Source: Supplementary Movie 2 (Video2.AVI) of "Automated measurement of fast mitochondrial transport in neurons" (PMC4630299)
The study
The authors test automated optical flow and particle tracking in ImageJ for measuring mitochondrial movement in cultured mouse hippocampal and cortical neurons, filmed on a robotic line-scanning confocal microscope.

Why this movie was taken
It is a test case for the optical flow algorithm. Live neurons, 9 days in culture, carry MitoTracker Green, which labels mitochondria (shown bright on black). In this version one mitochondrion was erased by hand with the Photoshop clone stamp; care was taken to leave the stationary mitochondria unchanged. Single panel, 100 x 100 pixels, 0.432 µm per pixel (about 43 µm across), 18 frames, 1.75 s apart. Images were acquired every 3.5 s, binned, drift-corrected, stretched twofold in time by interpolation, rotated and cropped. Whether the neurons are hippocampal or cortical, and whether any drug was present, is not stated for this movie.

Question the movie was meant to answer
What motion is present in the edited field, and what does the algorithm report for it compared with the unedited version?

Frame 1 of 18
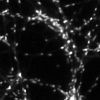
These neurons distribute mitochondria through long, thin neurites, where they supply ATP and buffer calcium far from the cell body. In neurons generally, kinesin-1 and dynein, linked through Miro and TRAK adaptors, haul mitochondria along microtubules at roughly 0.1 to 1 µm/s, while anchors such as syntaphilin hold many others in place, so only a minority move at any moment.

MitoTracker Green reveals only the mitochondria here, so their arrangement traces the otherwise nearly invisible neurites. Mitochondria crowd along an arcing tract, probably a thick dendrite or several bundled neurites, and into a dense cluster at its lower end, which may be a cell body or a crossing point. Thin processes, probably axons, carry short, well-separated mitochondria, such as the three strung across the open space inside the arc. Most organelles are discrete rods or dots, as is usual in neurites; apparent networks in the crowded tract may be neighbours too close to resolve.

One frame cannot separate anchored from travelling mitochondria. The next 30 seconds test which ones shift, and whether optical flow reports motion once one mitochondrion has been erased. That organelle's absence is therefore editing, not biology, and every second frame or so is probably interpolated, which will smooth real movement.

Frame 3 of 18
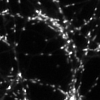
The mitochondria stay almost entirely where they were, both in the crowded arcing tract and in the thin processes. The three spaced along the neurite crossing the open area keep the same gaps, and the rods and branched-looking groups beside the tract keep their shapes, so I see no clear transport, fission or fusion. The opening frame is repeated, so only about 1.75 s of change is on view.

A mitochondrion hauled steadily at 0.5 µm/s would have moved about 0.9 µm, or two pixels, which should show, at least in the sparse neurites. The largest shift I find in a sparse neurite is about 0.2 µm, by the isolated mitochondrion on the thin vertical neurite at the left, toward the bright cluster below it. That is too small and too brief to call transport, and similar steps could be missed within the crowded tract.

The stillness fits organelles that are docked, perhaps by syntaphilin on axonal microtubules or by actin-based tethers, but a motor-driven organelle in a pause would look the same. Less than one original acquisition step has passed, so lasting anchorage cannot yet be separated from a brief stop.

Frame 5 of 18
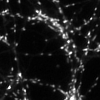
The mitochondria remain almost entirely in place, so their lack of net movement now spans about 5 s, one to two original acquisition steps. Organelles in the arcing tract and the three along the thin neurite crossing the open area keep their spacing, which makes lasting tethering somewhat more likely. Pauses in motor-driven transport can last longer than this, so they are not excluded.

One mitochondrion is probably an exception. On the thin vertical neurite at the left, the isolated organelle becomes more compact and moves about 0.3 µm closer to the bright cluster below it, adding to its first small step the same way. This could be the start of motor-driven movement or a tethered organelle jiggling, and it is still too small to call transport unless it continues.

A rod in the upper-left group now looks more beaded. Its pieces have not separated, so this is not evidence of fission; two overlapping mitochondria shifting slightly, or a small focus change, would look the same.

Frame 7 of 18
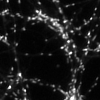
The isolated mitochondrion on the thin vertical neurite at the left is now creeping along its process. It moved a further 0.3 µm toward the bright cluster below, bringing its total to about 0.75 µm in one direction. The cluster and the three mitochondria on the horizontal neurite held their places, so residual drift of the field is an unlikely cause.

Repeated steps the same way favour slow directed movement over jiggling on a tether. At roughly 0.1 µm/s it sits at the bottom of the motor-driven range, which could mean a motor working against an anchor or short runs averaged with pauses. The neurite's microtubule polarity is unknown, so kinesin and dynein cannot be told apart.

The bright mitochondrion below and left of that cluster shifted by less than half a pixel, too little to call transport. Most others, including the three spaced along the horizontal neurite, remain in place after nearly 9 s, further favouring stable docking.

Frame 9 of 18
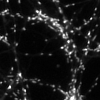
One mitochondrion at the lower bend of the arcing tract is stretching into a thin tubule. Its compact, bright body was almost unchanged through the first half of the interval, then became narrower and dimmer while a tapered arm reached about 1 µm toward the bright mitochondrion on the neighbouring strand. Signal lost from the body is matched by signal gained in the arm, which suggests the same organelle is being drawn out.

Extension of about 1 µm within 1.75 to 3.5 s (about 0.3 to 0.6 µm/s) matches motor speeds. Probably a motor pulls one end along a microtubule while the rest stays tethered; in other cells, the kinesin-1 motor KIF5B drives the rapid extension and retraction of such tubules (PMC7478960). An overlapping mitochondrion sliding away could look similar. The arm is also present in the unedited version, so the hand edit did not make it. It has not visibly joined its neighbour, so this is not evidence of fusion.

The creeping mitochondrion on the left vertical neurite slowed, moving only about 0.1 µm. The others remain docked.

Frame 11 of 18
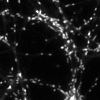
A small mitochondrion just below the bend of the arcing tract has moved next to its neighbour, and the two now look like one short rod. They were separate dots at the start. By mid-interval the lower one had faded and a link had appeared, and the lower spot is now empty. The shift is about 1.1 µm in 3.5 s or less (at least 0.3 µm/s), within the motor-driven range. End-to-end contact can precede fusion, but proximity at this resolution does not show that membranes merged. The half-way picture is probably an interpolated blend of before and after, so the step itself may have been quicker. The unedited version shows the same shift.

The drawn-out mitochondrion just above keeps its arm, which is slightly shorter and thicker, and has not reached its neighbour. A motor that lost its grip or stalled against a tether would produce this; it argues against continued pulling.

The left vertical neurite's creeping mitochondrion made no clear net progress, but it has not slipped back either. A motor pausing after a short run explains that better than jiggling, which should also carry it the other way. The rest remain docked.

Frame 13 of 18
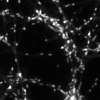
The drawn-out mitochondrion at the lower bend of the arcing tract is extending again. Its arm gained roughly 0.5 to 0.7 µm over 3.5 s (about 0.2 µm/s), narrowing behind a brighter tip that now lies almost against the neighbouring mitochondrion, while the body stayed put and became more compact. I had read the previous shortening as evidence against continued pulling; intermittent pulling against a tether now fits better. A thin neck between two lobes could precede division, but the lobes remain joined. Contact with the neighbour would not show fusion, and a second organelle sliding past is still possible.

Just below, the short rod is coming apart. Its lower mitochondrion reappears about 1 µm away, at its old position, while some signal still bridges the gap, probably an interpolated blend of the two positions. That reversal favours a transient encounter, not fusion, and bidirectional or tethered movement over a sustained run. It returns while the arm above is still lengthening.

In the upper-left group, one lobe of the beaded rod dims and blurs into the mitochondrion beneath it, while the other lobe stays bright and more distinct. This is probably local rearrangement or focus; division is not shown. The isolated mitochondria in the thin neurites stay docked.

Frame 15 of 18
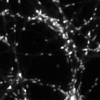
The drawn-out mitochondrion at the lower bend of the arcing tract has pulled its arm back in. The arm still bridged toward the neighbouring mitochondrion at mid-interval, then disappeared as the body became a brighter, short rod lying along the same axis. The tip withdrew roughly 1 to 1.5 µm in 3.5 s or less (at least 0.3 to 0.4 µm/s). Brightness returning to the body supports a single organelle and makes a second one sliding past less likely. Probably the motor let go and the stretched membrane recoiled toward its tether, though an opposing motor could also have hauled it back. No fragment remains at the tip, so the thin neck I flagged did not lead to division, and contact with the neighbour did not hold.

Just below, the short rod has resolved into two separate spots, the lower near its original position, further supporting a transient encounter over fusion. The mitochondria in the sparse neurites remain docked, with at most sub-pixel jiggling.

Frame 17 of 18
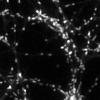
The mitochondria are almost all docked, and the one that had been pulling out and retracting its arm has settled. At the lower bend of the arcing tract it stays a compact, bright rod, with no new arm and no fragment left toward its neighbour. The separate spots below it also hold their places. This fits an organelle resting on its tether after the pull ended, though 3.5 s, about one original acquisition step, cannot exclude another attempt.

On the left vertical neurite, the isolated mitochondrion has started creeping again, moving nearly 0.3 µm closer to the cluster below after about 10 s almost at rest. It has now covered about 1.25 µm without reversing, which favours slow runs separated by pauses over jiggling on a tether. A faint mitochondrion now shows at the left edge of the field, left of that cluster. It may be travelling in along a neurite, but one appearance cannot distinguish transport from a focus change.

The three mitochondria along the horizontal neurite have kept their spacing through about 26 s of recorded change, strengthening the case for stable anchoring over a brief pause.

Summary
These neurons hold most of their mitochondria in place along their neurites, where in other work local organelles supply ATP and buffer calcium while a minority travels on microtubule motors. MitoTracker Green shows nearly all of them keeping position through the movie (about 26 s of change, since the first frame is repeated), including the three spaced along the thin horizontal neurite, so docking is more likely than brief pauses.

The clearest activity is at the lower bend of the arcing tract. There a compact mitochondrion put out a thin arm of about 1 µm by 14 s, shortened it slightly, lengthened it again by 21 s and retracted it by 24.5 s without leaving a fragment. Just below, two spots drew together by 17.5 s and were separating again by 21 s.

The mitochondrion on the left vertical neurite crept about 1.25 µm toward the cluster below, with a long near-pause in the middle and no lasting reversal. No fission, fusion or sustained long-range transport was visible.

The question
The first half can be answered. The edited field contains mainly stationary mitochondria, sub-pixel wobble, slow creep on the left neurite and reversible shape changes at the lower bend (frames 9 to 15). The unedited Movie 1 differs only along the horizontal neurite. There the erased mitochondrion starts before the first of the three stationary ones, passes two of them and ends before the third, covering about 10.5 µm at a mean of 0.4 µm/s. Motors can therefore run along that process, and its three stationary mitochondria are more likely held individually than stranded on a blocked track.

What the authors' algorithm reports is not shown in either movie. Any difference it finds must come from that neurite. A generic optical flow estimate there gives about 0.02 µm/s in the edited version and mostly 0.1 to 0.2 µm/s in the unedited one, but it does not pick out the arm. The edited field is not a perfect zero-motion control, because the arm, the paired spots and the creep are real and appear in both versions. Interpolation may smooth or blend their steps.

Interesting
1. The mitochondrion at the lower bend extends and retracts an arm from a fixed body, with total signal nearly constant. A motor may pull one end while a tether holds the rest, as in KIF5B-driven tubulation in other cells (PMC7478960). I am fairly sure of the shape change and unsure of the cause; a passing organelle is less likely. Film faster with matrix photoactivation and kinesin-1 or Miro1 depletion.

2. The two spots about 1.5 µm below draw together after the arm appears, but the lower one is back while the arm is at its longest, before it retracts. One shared pull is therefore less likely than separate movements in the same place, perhaps on common microtubules or ER contacts. Confidence is low, from a single episode. Image mitochondria with microtubules and ER, and test whether such movements correlate beyond chance.

3. The left-neurite mitochondrion creeps at about 0.05 µm/s on average and nearly 0.1 µm/s when moving, below the erased organelle's speed. A motor may work against an anchor, or the neurite itself may shift. I am fairly sure of the displacement. Track it longer with a plasma-membrane marker; syntaphilin loss would test the anchor only if this is an axon, since syntaphilin is absent from dendrites (PMC10766606).

